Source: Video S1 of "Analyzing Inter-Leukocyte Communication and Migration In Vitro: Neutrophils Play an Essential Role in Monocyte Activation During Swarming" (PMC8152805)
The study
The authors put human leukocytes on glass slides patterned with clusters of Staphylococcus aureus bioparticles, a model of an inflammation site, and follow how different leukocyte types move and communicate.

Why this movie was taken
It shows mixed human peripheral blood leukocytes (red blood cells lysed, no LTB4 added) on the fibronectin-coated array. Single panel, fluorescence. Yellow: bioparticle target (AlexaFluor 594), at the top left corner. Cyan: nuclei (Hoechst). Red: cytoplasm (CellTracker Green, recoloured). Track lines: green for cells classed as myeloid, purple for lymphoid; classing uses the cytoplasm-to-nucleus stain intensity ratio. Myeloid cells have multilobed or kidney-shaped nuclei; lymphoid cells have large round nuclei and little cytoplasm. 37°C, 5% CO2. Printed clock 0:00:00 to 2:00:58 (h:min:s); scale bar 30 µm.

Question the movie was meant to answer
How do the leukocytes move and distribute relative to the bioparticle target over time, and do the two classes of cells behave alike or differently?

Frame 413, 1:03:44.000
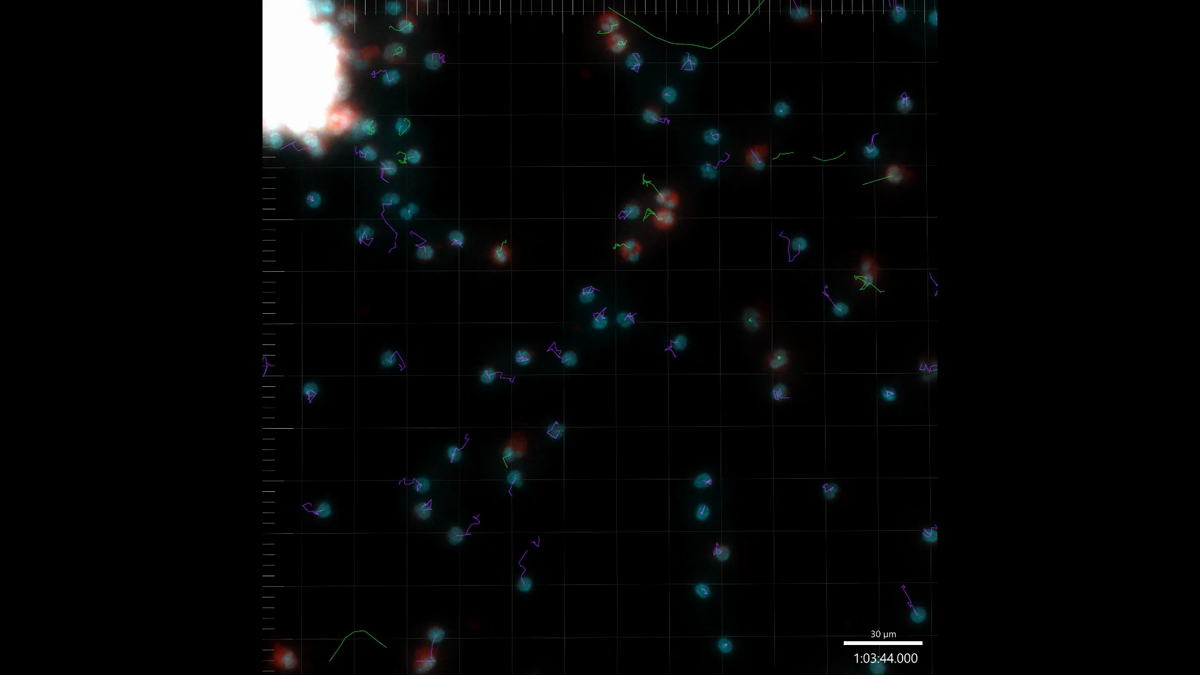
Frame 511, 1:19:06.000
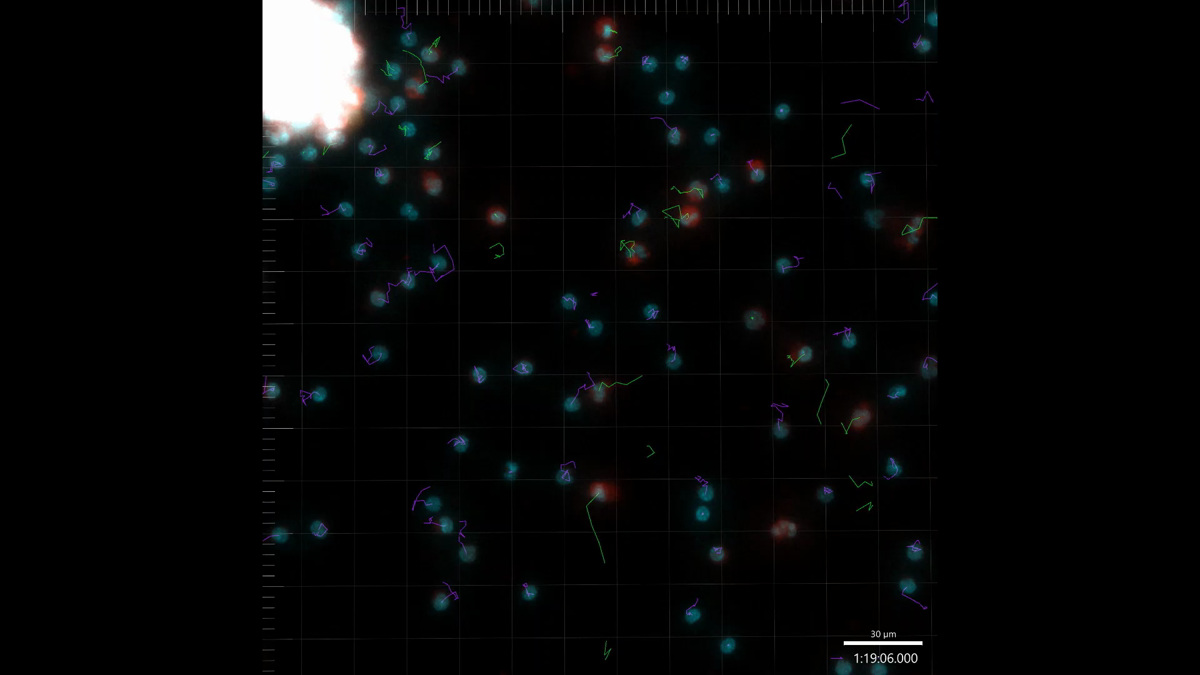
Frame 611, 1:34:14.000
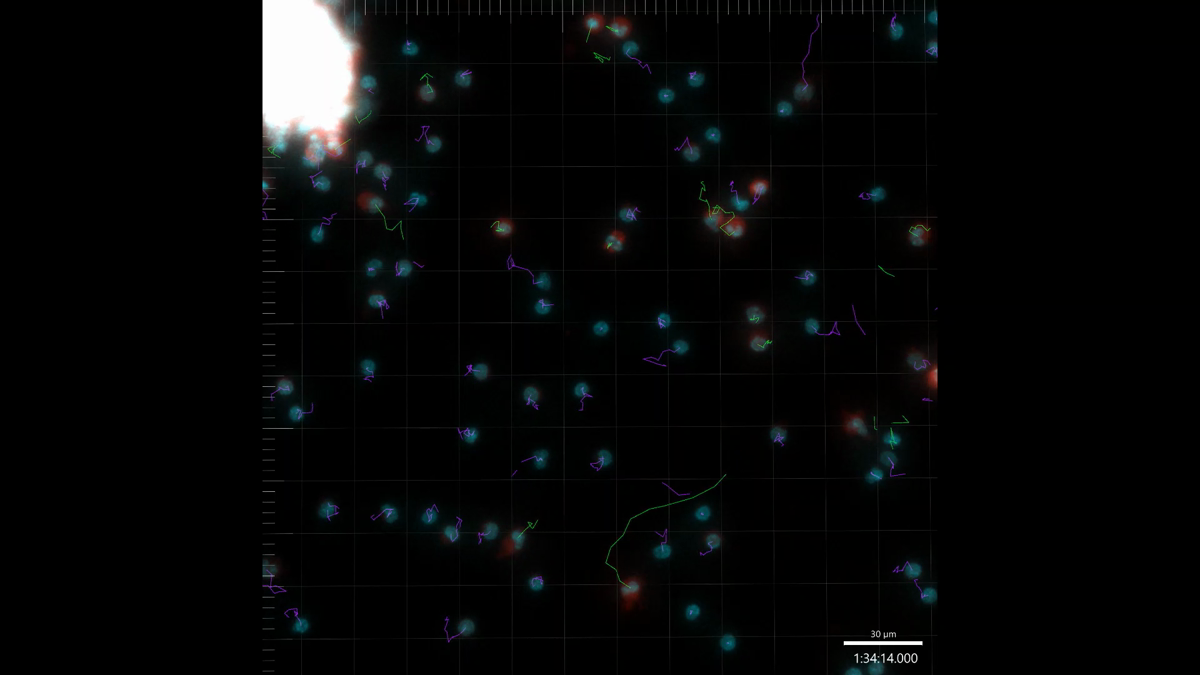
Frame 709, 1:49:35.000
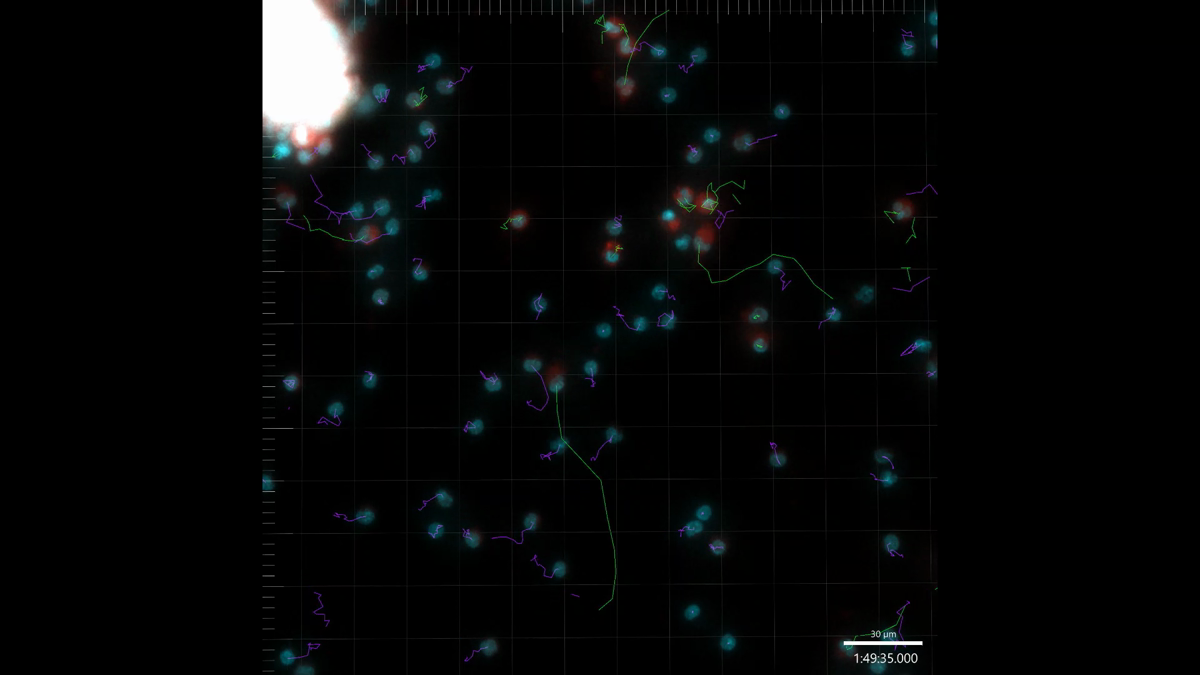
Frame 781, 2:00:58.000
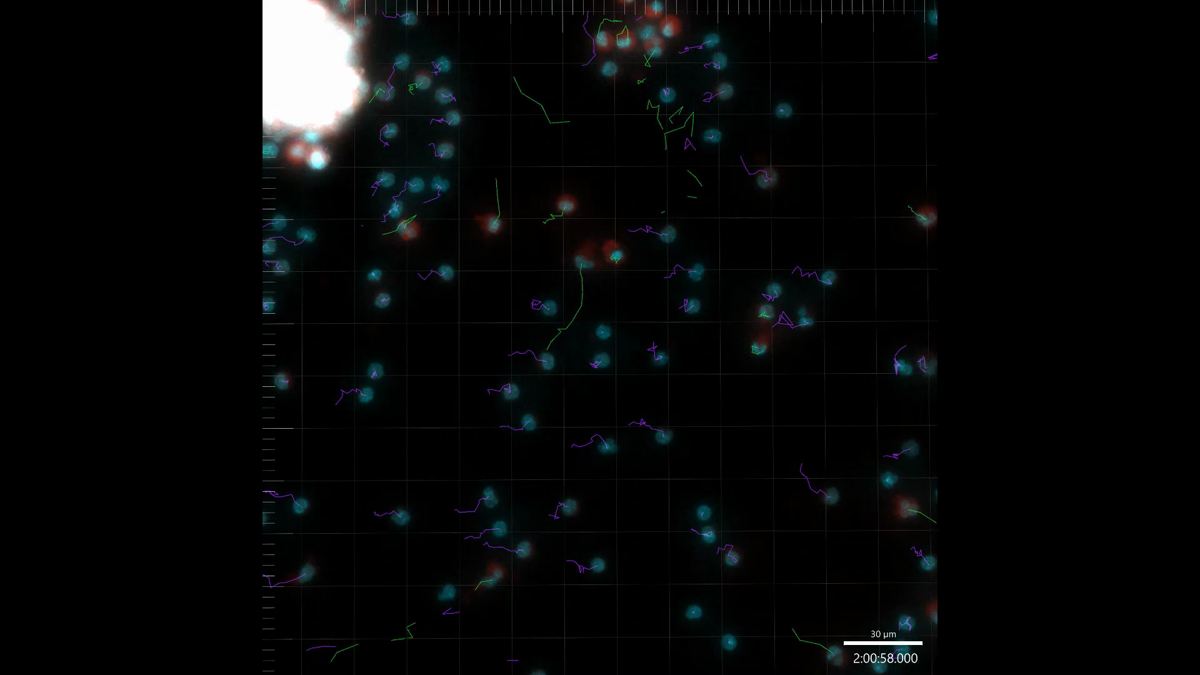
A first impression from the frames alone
A particle-free myeloid clump migrates as a unit and fuses with another stationary myeloid group. Seen: the mid-field clump, fed by single arrivals including one that crossed about 100 µm, moves about 70 µm and merges by frame 781 with a pair that had lingered at the upper border since roughly frame 268. It gains only about 25 µm toward the target. Inference: clumps without visible particles act as mobile secondary attraction centres, perhaps by self-made LTB4 plus adhesion. This would make the swarm system multi-centred, with loss of recruits to satellites. A detached bioparticle carried inside the clump is not excluded.

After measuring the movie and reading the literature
Off-target white-cell clump travels and meets another
In one event late in one movie, a loose group of about five to seven white blood cells far from the bacterial particles moved together for roughly 65 micrometres and touched another small group just before filming ended; cells in close contact do tend to move alike, but a test for attraction from a distance found none.

Two tests limit this finding. The one that asks whether myeloid cells head for each other over a distance came out null: isolated cells 20-60 µm from a neighbour moved toward it in 52% of 42 steps, no more than a time-shifted control. The other, a merger rate, cannot be run, because there is one merger.

What is seen is this. Two hours into the experiment most myeloid cells sit in the swarm on the bacterial target. A few remain in mid-field as a clump. It keeps its place until about frame 721 while single cells arrive and its cytoplasm signal nearly doubles. It then moves about 66 µm in 11 minutes, gaining some 35 µm toward the target. An elongated cell leads and the others string out and swap neighbours. The group meets two myeloid cells long settled at the upper border. Contact lasts only the final two minutes, so lasting fusion is not shown.

Artefacts do not explain the travel. Nearby lymphoid cells drift to the right, not with the clump. Duplicate file frames only thin the time points. Independent walkers drawn from 30 myeloid tracks did not reproduce the shift in 20,000 draws; fast movers did in 0.06%, none staying compact.

What holds the cells together? With stricter cell typing, far myeloid cells were clustered above label shuffling in 19 of 19 frames, with only a small excess at frame 1. Pairs closer than 20 µm shared a direction (26 pairs; 18 without the event), while pairs further apart did not. That favours contact cohesion, at about 60%, over attraction from afar, at about 20%. The direction measure has no null interval and could be biased by track swaps. A shared attractant beyond the border remains possible, and a chance meeting could explain the final contact. Adhesion, LTB4 and cell death are untested; a small carried particle is not excluded.

The wider claim, that clumps rob the main swarm, is not shown: an earlier group went straight to the target. Of four other movies, one has a lasting off-target clump, and it hardly moves; none showed travel with contact, though three were only sampled.

The source paper's Results and Figures 1-3 treat the target swarm and single tracks only. Transient neutrophil clusters are known in zebrafish; the likeliest precedent for merging swarms could not be read. I call it a new case of a known kind, seen once.

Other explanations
1. Chance encounter with the pair: about 40% for the contact itself, because 1 of 1 event gives no merger rate. Chance is unlikely (about 5%) for the joint travel.
2. Shared attractant beyond the upper border: about 25%. For: heading toward and partly across that edge. Against: designed targets are 500 µm apart and one myeloid cell came down from that border at 697-733. Nothing outside the view can be checked.
3. Mutual attraction over distance, for instance LTB4: about 20%. For: single arrivals. Against: null approach test. No inhibitor in this movie.
4. Dying cell as seed: about 15%. For: peak nuclear stain in the clump area 130-148 against 92-120 elsewhere at most times 691-769, and a bright nucleus with little cytoplasm dye at 709. Against: at 777 it is 133 against 129; the pair itself is as bright (146 at 769); overlap also brightens. No death marker.
5. Stray or carried particle: about 10%.
6. Preparation aggregates: explain part of the early clumping (small excess at frame 1), not the late arrivals.
7. Flow or stage drift: rejected.

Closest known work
Nearest opened: PMC8298094 (passages), zebrafish neutrophil swarms; pioneer-centred, with transient swarms that form and dissolve several times and persistent ones growing for at least 1 h. Same: self-organised, short-lived neutrophil clusters. What is left as new: a small human myeloid group that changes place and contacts another off-target group in vitro, seen once.
PMC7372224 (passages): LTB4 and calcium signalling favoured in neutrophil clusters at wounds; no travelling clusters in the passages read.
PMC9038224 (term search): no hit in its main text on merging or competing swarms.
PMC4965216 (abstract only): induced homotypic aggregation of human neutrophils.
PMC4607978 (abstract only): tumour-cell clusters migrate and coalesce, fitted by chemotaxis; different cells.
PMC2569002 (tried for Chtanova 2008, remembered as describing merging swarms): not readable, so a lead only; it may already hold the result.

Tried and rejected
Attraction over 20-60 µm: tested, no effect beyond the null. Flow or drift: rejected. Phase correlation as drift test: set aside because of the printed grid. Visible particle: none in frame 1 at either place, late index unclear. Independent walkers: do not reproduce the travel. First cell typing: replaced by a stricter one, result held. First detection script returned nothing, rerun. Merger-rate test: cannot be run on 1 event. Inhibitor or particle-free slides: not among the movies.

